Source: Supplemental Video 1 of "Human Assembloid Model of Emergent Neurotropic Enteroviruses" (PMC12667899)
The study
The authors join human spinal cord/hindbrain organoids, grown from induced pluripotent stem cells, to 3D cultures of human skeletal muscle cells. They use these assembloids to test what poliovirus, EV-D68 and EV-A71 do to nerve and muscle function.

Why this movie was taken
It is the uninfected control for the movies of infected assembloids. No virus was added. The three panels, left to right, are labelled Day 0, Day 2 and Day 8; day 0 is the baseline, about 2 weeks after assembly. The methods say the same fields were imaged at each time point. The images are grey-scale transmitted light (bright-field), with no fluorescent marker, taken with a 10x objective on a confocal microscope at 37°C. Each panel is a separate recording of about 2 min, with a printed clock from 0 to 120.156 s; the paper gives 14.7 frames/s for acquisition, but the movie has fewer distinct frames. The scale bar length is not stated for the movie; imaging fields were 931 by 931 µm.

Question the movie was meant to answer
What spontaneous movement, if any, is there in the muscle of an uninfected assembloid, and does it differ between days 0, 2 and 8?

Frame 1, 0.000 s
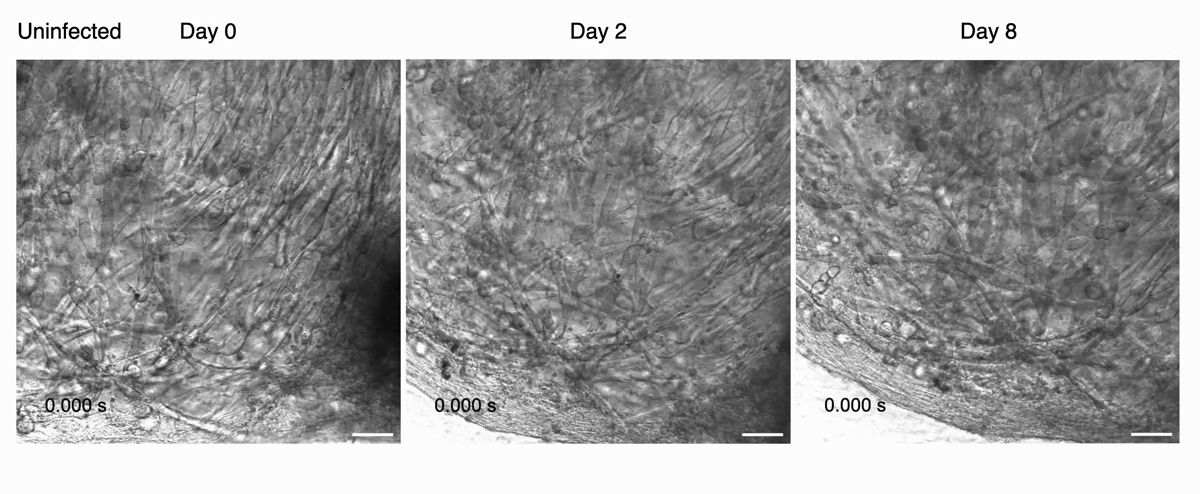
The assembloid joins two human tissues: a spinal cord/hindbrain organoid containing neurons, probably including motor neurons, and a 3D skeletal muscle culture of long cells, many of them presumably fused into multinucleated myotubes. In the normal motor unit, a motor neuron fires, acetylcholine released at the junction depolarises the fibre, the sarcoplasmic reticulum releases calcium, and actin and myosin shorten the fibre, which relaxes as calcium is pumped back. Cultured myotubes can also twitch without nerve input, so movement alone would not prove that neurons drive it. This control asks how much the uninfected muscle moves by itself and whether that persists over eight days, the baseline for judging paralysis by enterovirus.

At clock zero, the muscle in all three recordings is a dense tissue of elongated, fibre-like cells. On days 0 and 2 many run in parallel toward a thick, opaque mass at the tissue's side, possibly the neural organoid, though bright-field cannot identify it; parallel fibres would pull along a shared axis. Rounded cells or vesicles lie among them, and a compact layer borders the medium on days 2 and 8. The tissue looks intact at day 8, without wholesale loss of fibres. A single frame cannot show whether any fibre is contracting.

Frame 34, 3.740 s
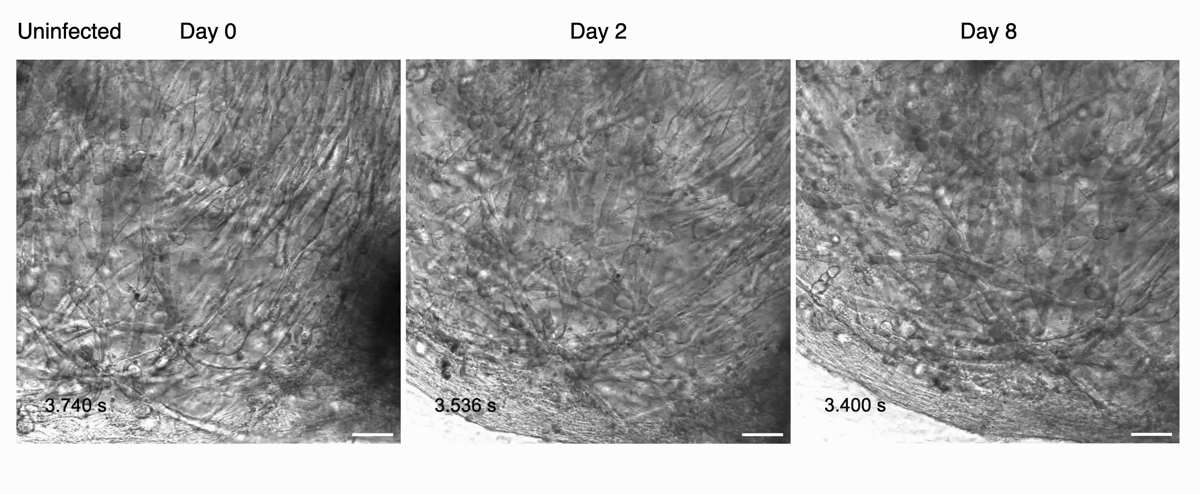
The muscle is already twitching in all three recordings, so some fibres are being excited repeatedly without any stimulus. On day 8, a strand of fibres just inside the border layer tugs its neighbouring vesicles by 2–3 µm almost twice a second. On day 0, parallel fibres near the rim of the opaque mass beat by about 1.5 µm, roughly once a second, and a strip of tissue beside one dense knot at the edge is drawn inward by about 3.5 µm at 2–3 s and then returns. On day 2, parallel fibres deep in the tissue twitch at about 2.5 s.

Each quick pull and return is what a brief calcium release should produce: cross-bridges form, the fibre shortens, and calcium is pumped back. Much of the surrounding tissue, including the vesicle chain on day 8, hardly moves, so only some fibres are active. In human assembloids of this kind, acetylcholine-receptor block with curare stopped spontaneous contraction and muscle alone stayed still (PMC12590865), so motor neurons are the likely drive here, but bright-field does not show them firing.

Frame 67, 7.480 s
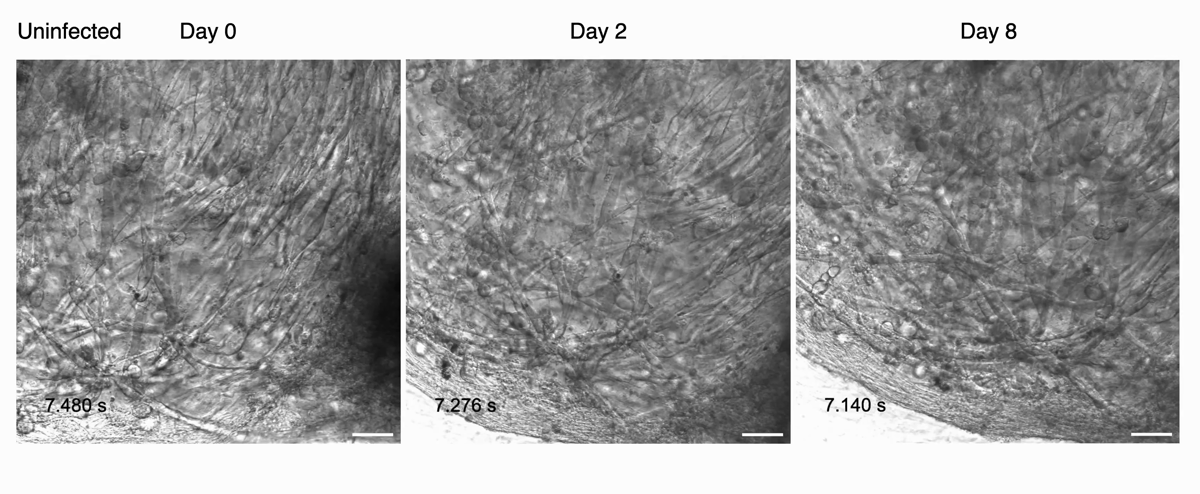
The muscle contracts with different rhythms on each day. On day 0, the strip beside the edge knot is drawn inward again, from about 5 to 7 s with a partial release in the middle. This is longer than a single twitch and probably reflects repeated activation before calcium is cleared. On day 2, the deep parallel fibres give a strong twitch of about 3 µm at 4.1 s, and a separate group on the far side of the tissue pulls at about 5.2 s.

On day 8, the strand inside the border layer keeps beating at nearly two per second. From about 6.8 s the long fibre lying between the dense knot and the border layer also starts to shorten, and it is still pulling as the interval ends. The strand does not change pace as the long fibre joins in, so the two are probably excited independently, perhaps by different motor neurons. Bright-field cannot identify the source.

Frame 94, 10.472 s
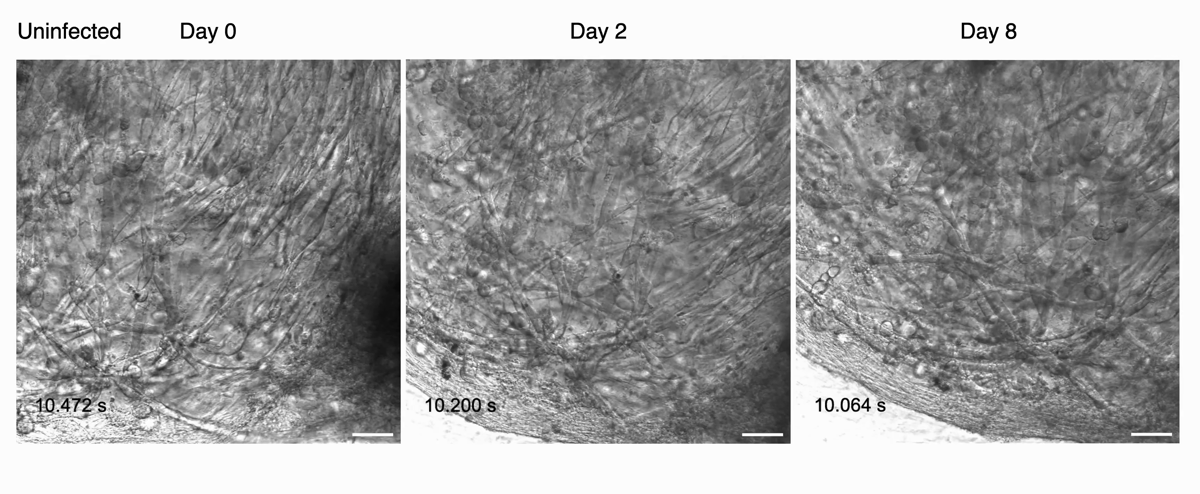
On day 8 the long fibre beneath the dense knot makes a strong pull: its tissue is displaced by up to about 8 µm at 7.7 s, relaxes within about half a second, and twitches again more weakly at 8.8 s. The knot and nearby border tissue are dragged with it by only 1–3 µm, so the force is spread into a tissue that stretches and recoils. The strand farther along the border continues beating at nearly two per second.

The day 2 parallel fibres twitch twice, at about 9.0 and 10.4 s, each time returning to the same resting place. On day 0 the strip beside the edge knot rests, while the fibres near the rim of the opaque mass keep twitching about once a second. Activity therefore comes and goes in separate groups of fibres. The unequal size of the two day 8 pulls could mean that more fibres, or more impulses per fibre, took part in the first.

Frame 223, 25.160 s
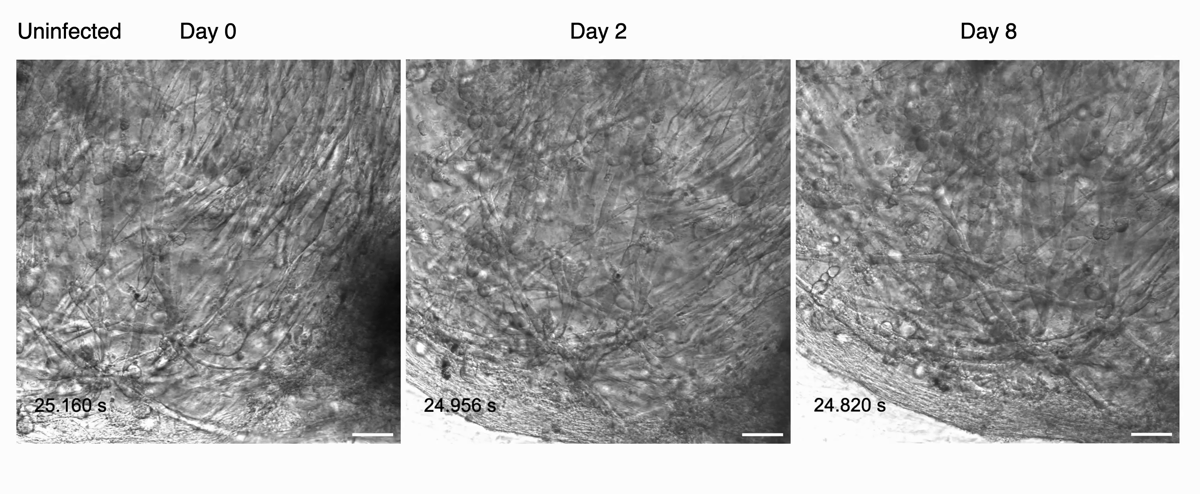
The muscle stays active on all three days, and a slower event appears on day 0. At about 20.5 s the parallel fibres flanking the opaque mass slide roughly 2 µm along their own axis within half a second and then stay there. This is a lasting change of tension, from sustained shortening of one fibre group or release of another; the direction alone does not settle which. The strip beside the edge knot makes one pull, lasting about a second, at 15 s, and the fibres near the mass's rim keep twitching about once a second.

On day 2, the deep parallel fibres twitch nine times, irregularly, each taking only about a third of a second. On day 8, the long fibre beneath the knot twitches six times, mostly clustered between 12 and 17 s, and the border strand continues at about 1.75 per second. Clusters separated by pauses resemble burst firing, while the even strand suggests a steadier drive.

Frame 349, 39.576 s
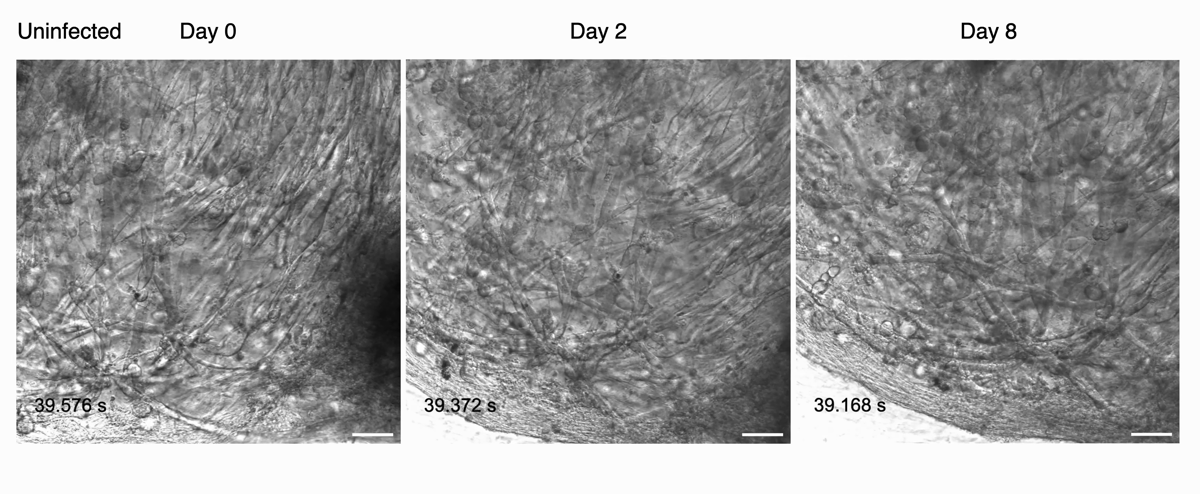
On day 0 the strip beside the edge knot becomes much more active. From about 26 s it makes irregular pulls, and by 31 s it flutters quickly about a partly drawn-in position. Pulls arriving before the tissue has recoiled would add up in this way, as in an unfused tetanus, which is the probable explanation. The fibres flanking the opaque mass keep the shifted position they took earlier.

On day 2 the deep parallel fibres twitch seven times, the largest by about 3 µm at 26 and 33 s, and the fans beside the border layer are tugged by 1–2.5 µm. On day 8 the border strand beats at about 1.7 per second, the long fibre twitches at about 30 s, and the vesicle chain is pulled inward by nearly 3 µm at 28.6 and 34.9 s. The chain moves at different times from the strand, so a third set of fibres is probably pulling on it.

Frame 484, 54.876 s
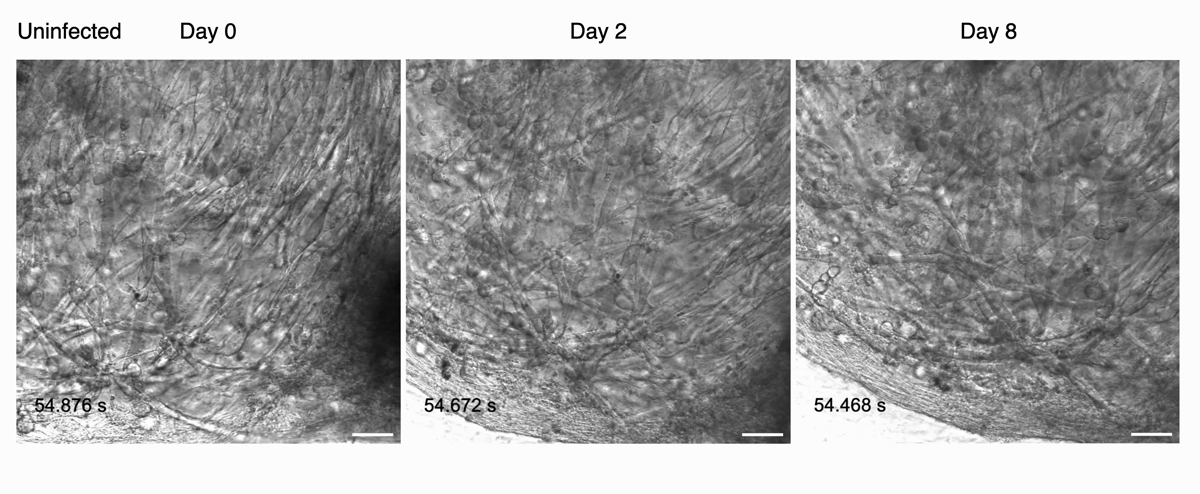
On day 0 new groups of fibres become active one after another. The parallel fibres flanking the opaque mass hold still until about 48.5 s, then abruptly begin rhythmic contraction at 1.7 per second or faster, sliding about 3 µm each way. Fibres entering the edge knot from the side away from the mass give one isolated twitch at 43 s and begin a steady series at 51 s, about one every 1.1 s. Their separate start times suggest separate drives, perhaps different motor neurons beginning to fire, rather than one wave through the tissue.

On day 8 the long fibre beneath the knot pulls at 45 s and, strongly, by about 7 µm, at 49 s; the vesicle chain is displaced at about the same moment, though the two do not generally move together. The border strand keeps its rhythm, now about 1.65 per second. On day 2 the deep parallel fibres twitch five times, with one strong pull near 46 s.

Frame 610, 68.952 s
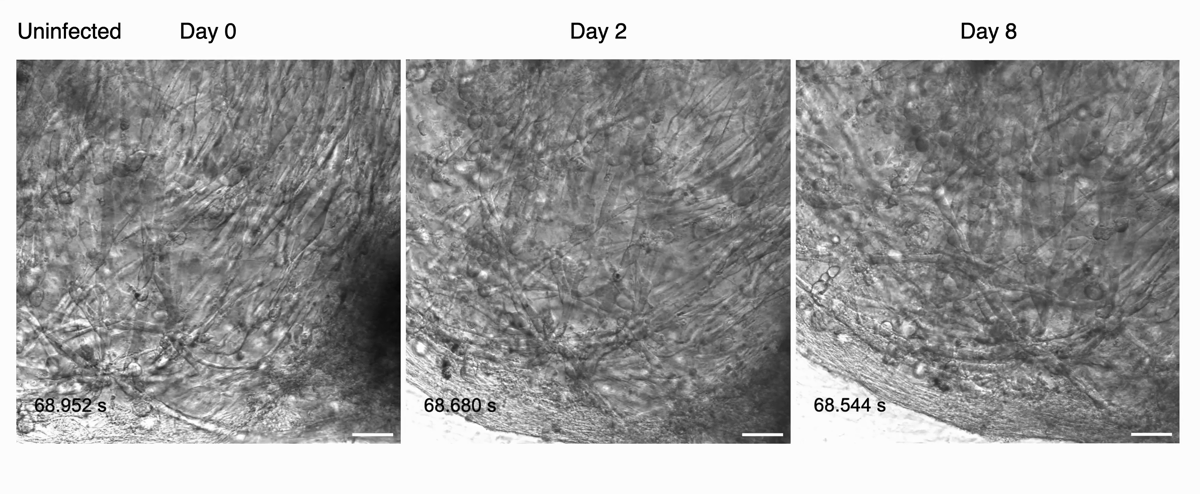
On day 0 the strip beside the edge knot now switches between two positions about 4 µm apart, and holds each for seconds. It relaxes outward at about 57.5 s, is drawn in from 59.5 to 63.5 s, relaxes, and is drawn in again from 66.4 s. Such plateaus fit sustained, tetanus-like contraction better than single twitches. The knot itself shifts by up to 3–4 µm, so it is not a fixed anchor. The fibres entering it from the other side speed up from about one to 1.6 beats per second.

On day 2 both fans are drawn slightly inward for about 10 s from 56.5 s, and tissue next to them, toward the opaque mass, holds a pull of over 2 µm from 63.8 to 65.5 s, while the deep parallel fibres keep twitching. On day 8 the long fibre twitches three times before 58 s and then falls quiet; the border strand continues but slows to about 1.45 per second.

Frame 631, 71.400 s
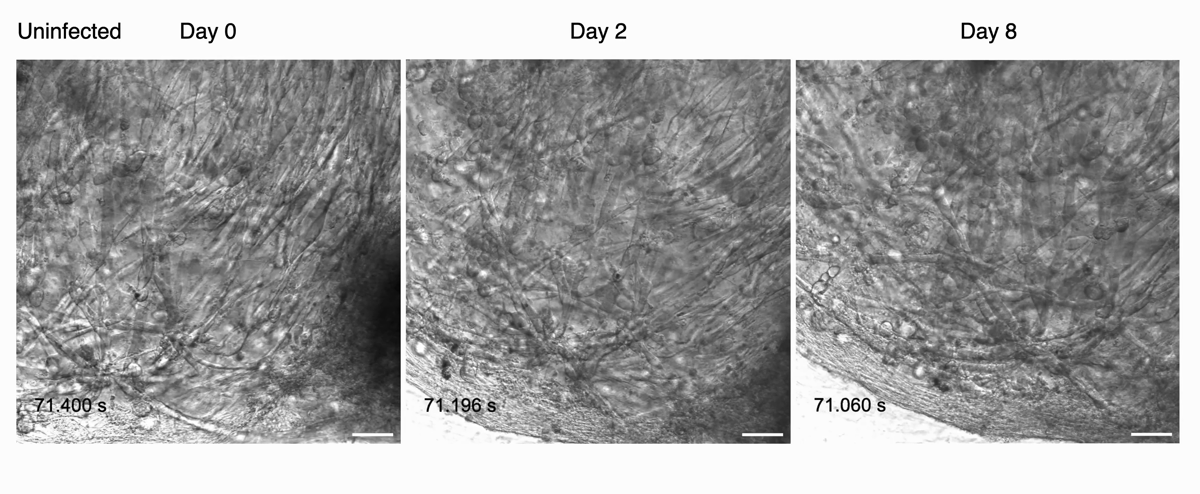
Different fibre groups are in different states at the same moment. On day 0 the strip beside the edge knot stays drawn in throughout these 2.4 s, while the fibres flanking the opaque mass beat at about 1.7 per second or faster with strokes of about 3 µm, and those entering the knot from the other side beat at a similar rate with smaller strokes. One group therefore sustains force while the others contract and relax.

On day 8 the border strand beats at about 1.4 per second, moving its tissue by nearly 3 µm each time, while the long fibre beneath the knot remains quiet. Day 2 is the calmest, with one small twitch of the deep parallel fibres at about 69.5 s. A pause of a few seconds is ordinary for that irregular group and does not mean that its nerve supply or contractile machinery has failed.

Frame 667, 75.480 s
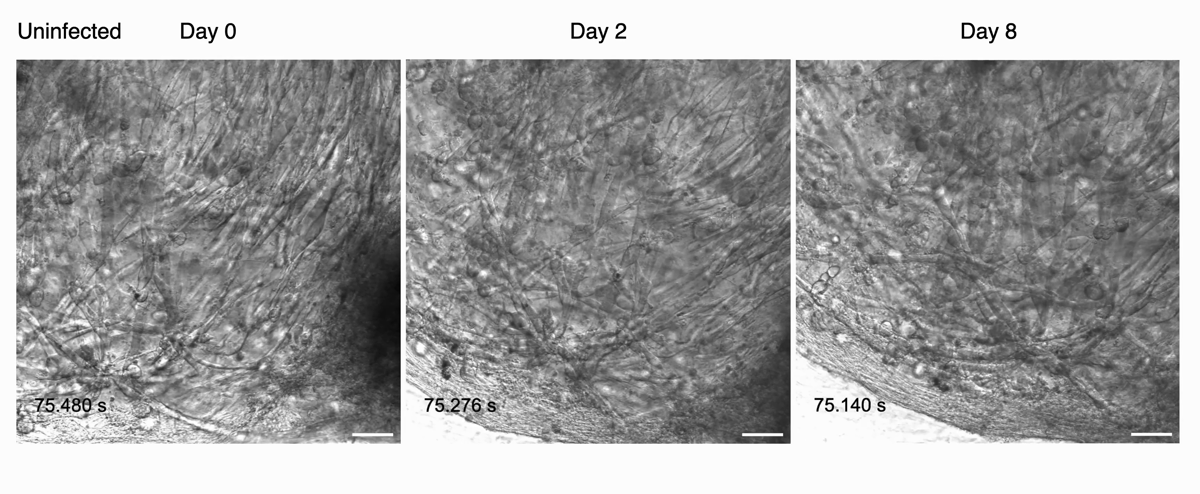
On day 0 the strip beside the edge knot relaxes outward at about 73.3 s, ending a contraction held for roughly 7 s. This shows that the held state is reversible and not a permanent contracture: the muscle can still lower its force and the tissue recoils. The fibres flanking the opaque mass and those entering the knot from the other side continue their rapid beats.

On day 2 the deep parallel fibres twitch at about 72.7 s and more strongly, by 2.5 µm, at 75.4 s. On day 8 the border strand carries on, its pace down to about 1.3 per second while its stroke remains close to 3 µm. A slower rate with an undiminished stroke suggests that excitation arrives less often, rather than that the fibres are weakening. The long fibre beneath the knot stays quiet, although the knot is nudged slightly.

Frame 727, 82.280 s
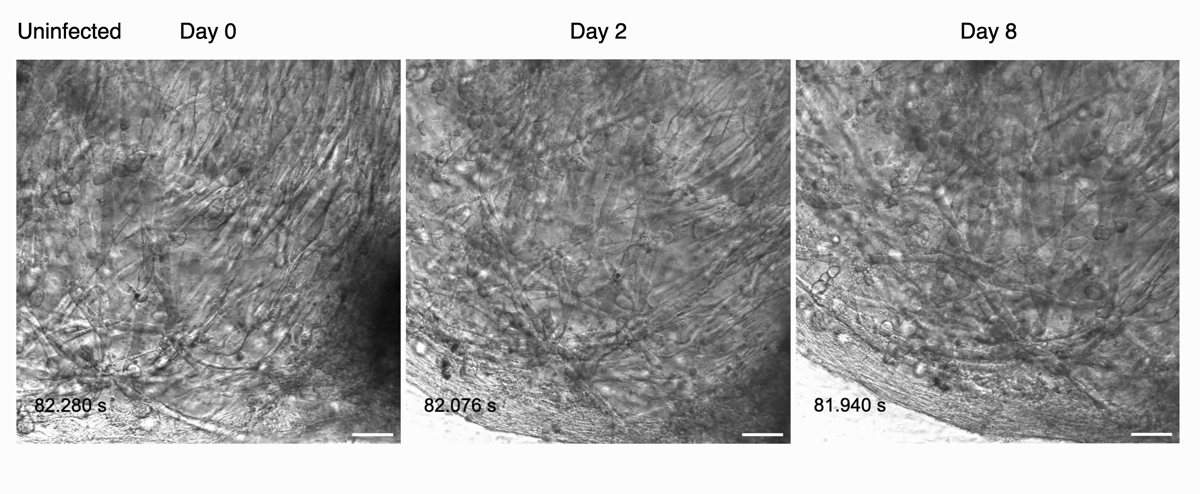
The muscle remains active on every day. On day 0 the strip beside the edge knot is drawn in again from about 78.5 to 81 s and then released, with the usual travel of about 4 µm. The fibres near the rim of the opaque mass still twitch, but now about every 1.2–1.4 s instead of every 0.9 s as at the start, so their rhythm has slowed.

On day 2 the deep parallel fibres twitch at 77.4, 79.0 and 80.3 s, the middle one by more than 3 µm. On day 8 the vesicle chain is pulled inward by 3.3 µm at 77.9 s and by 2.4 µm at 80.1 s, showing passive tissue being dragged by contracting fibres close by. The border strand slows further, to a beat about every 0.9 s, with its stroke maintained. Slowing in two unrelated groups could reflect motor neurons whose discharge is declining, or a slowing rhythm within the fibres themselves.

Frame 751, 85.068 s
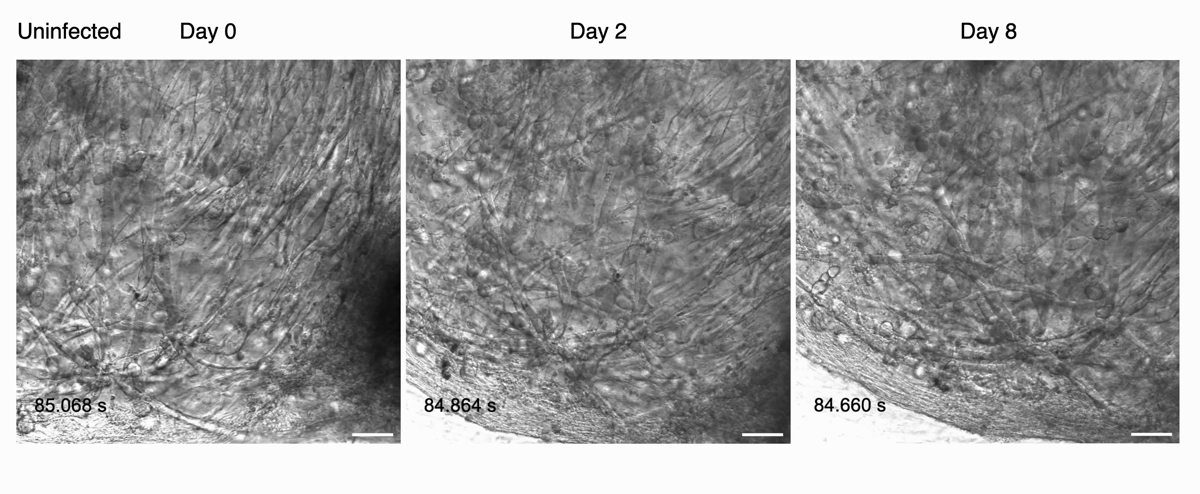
On day 8 the long fibre beneath the dense knot starts contracting again after about 26 s of quiet, with a strong pull of more than 5 µm at 83.3 s and a weaker one at 84.8 s. Its silence was therefore a pause between bursts, not loss of contractile ability. The border strand has slowed to roughly one beat per second and keeps its own timing.

On day 2 one part of the deep parallel fibres pulls by 3 µm at 83.5 s while its neighbours barely move, and those neighbours twitch at 84.4 s, so adjacent bundles can be activated separately as well as together. On day 0 the strip beside the edge knot is drawn in from about 84 s, and the fibres flanking the opaque mass continue to beat. Differences in timing between such close fibres are what separate motor units would give, though uncoupled self-exciting fibres could look the same.

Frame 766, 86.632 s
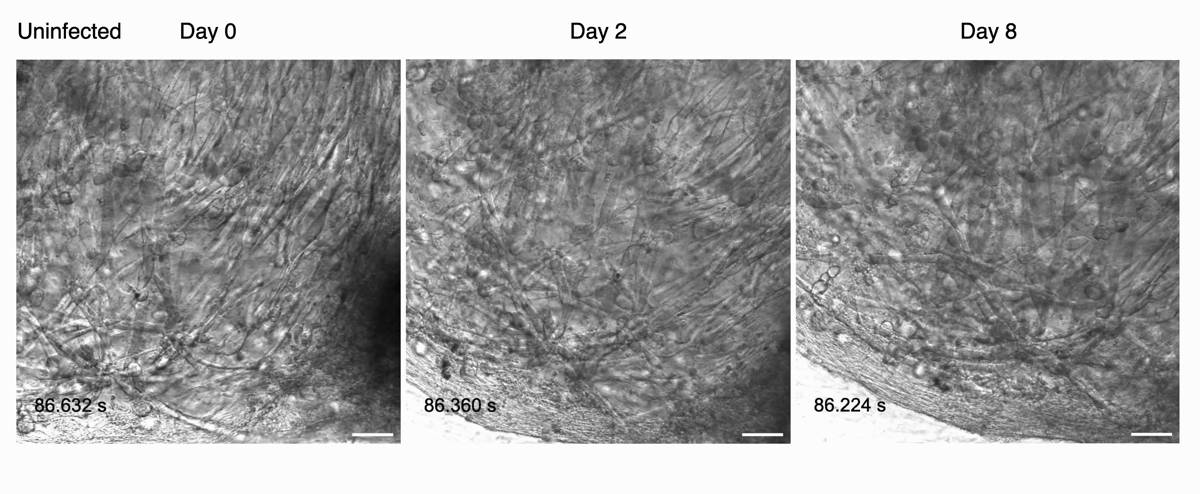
The day 8 border strand beats at about 85.1 and 86.2 s and returns to its relaxed position after each. Its beats are now about 1.1 s apart, against about 0.55 s at the start, while each stroke is still nearly 3 µm. Undiminished strokes argue against simple exhaustion of the contractile machinery; less frequent excitation is more likely. The long fibre beneath the knot adds a twitch of about 2 µm at 85.7 s, between the strand's beats, again on its own timing.

On day 0 the strip beside the edge knot stays drawn in and the fibres flanking the opaque mass keep up their quick beats. On day 2 the deep parallel fibres are still for these 1.6 s, within the normal spread of their pauses, so this short gap is not evidence of a difference between days.

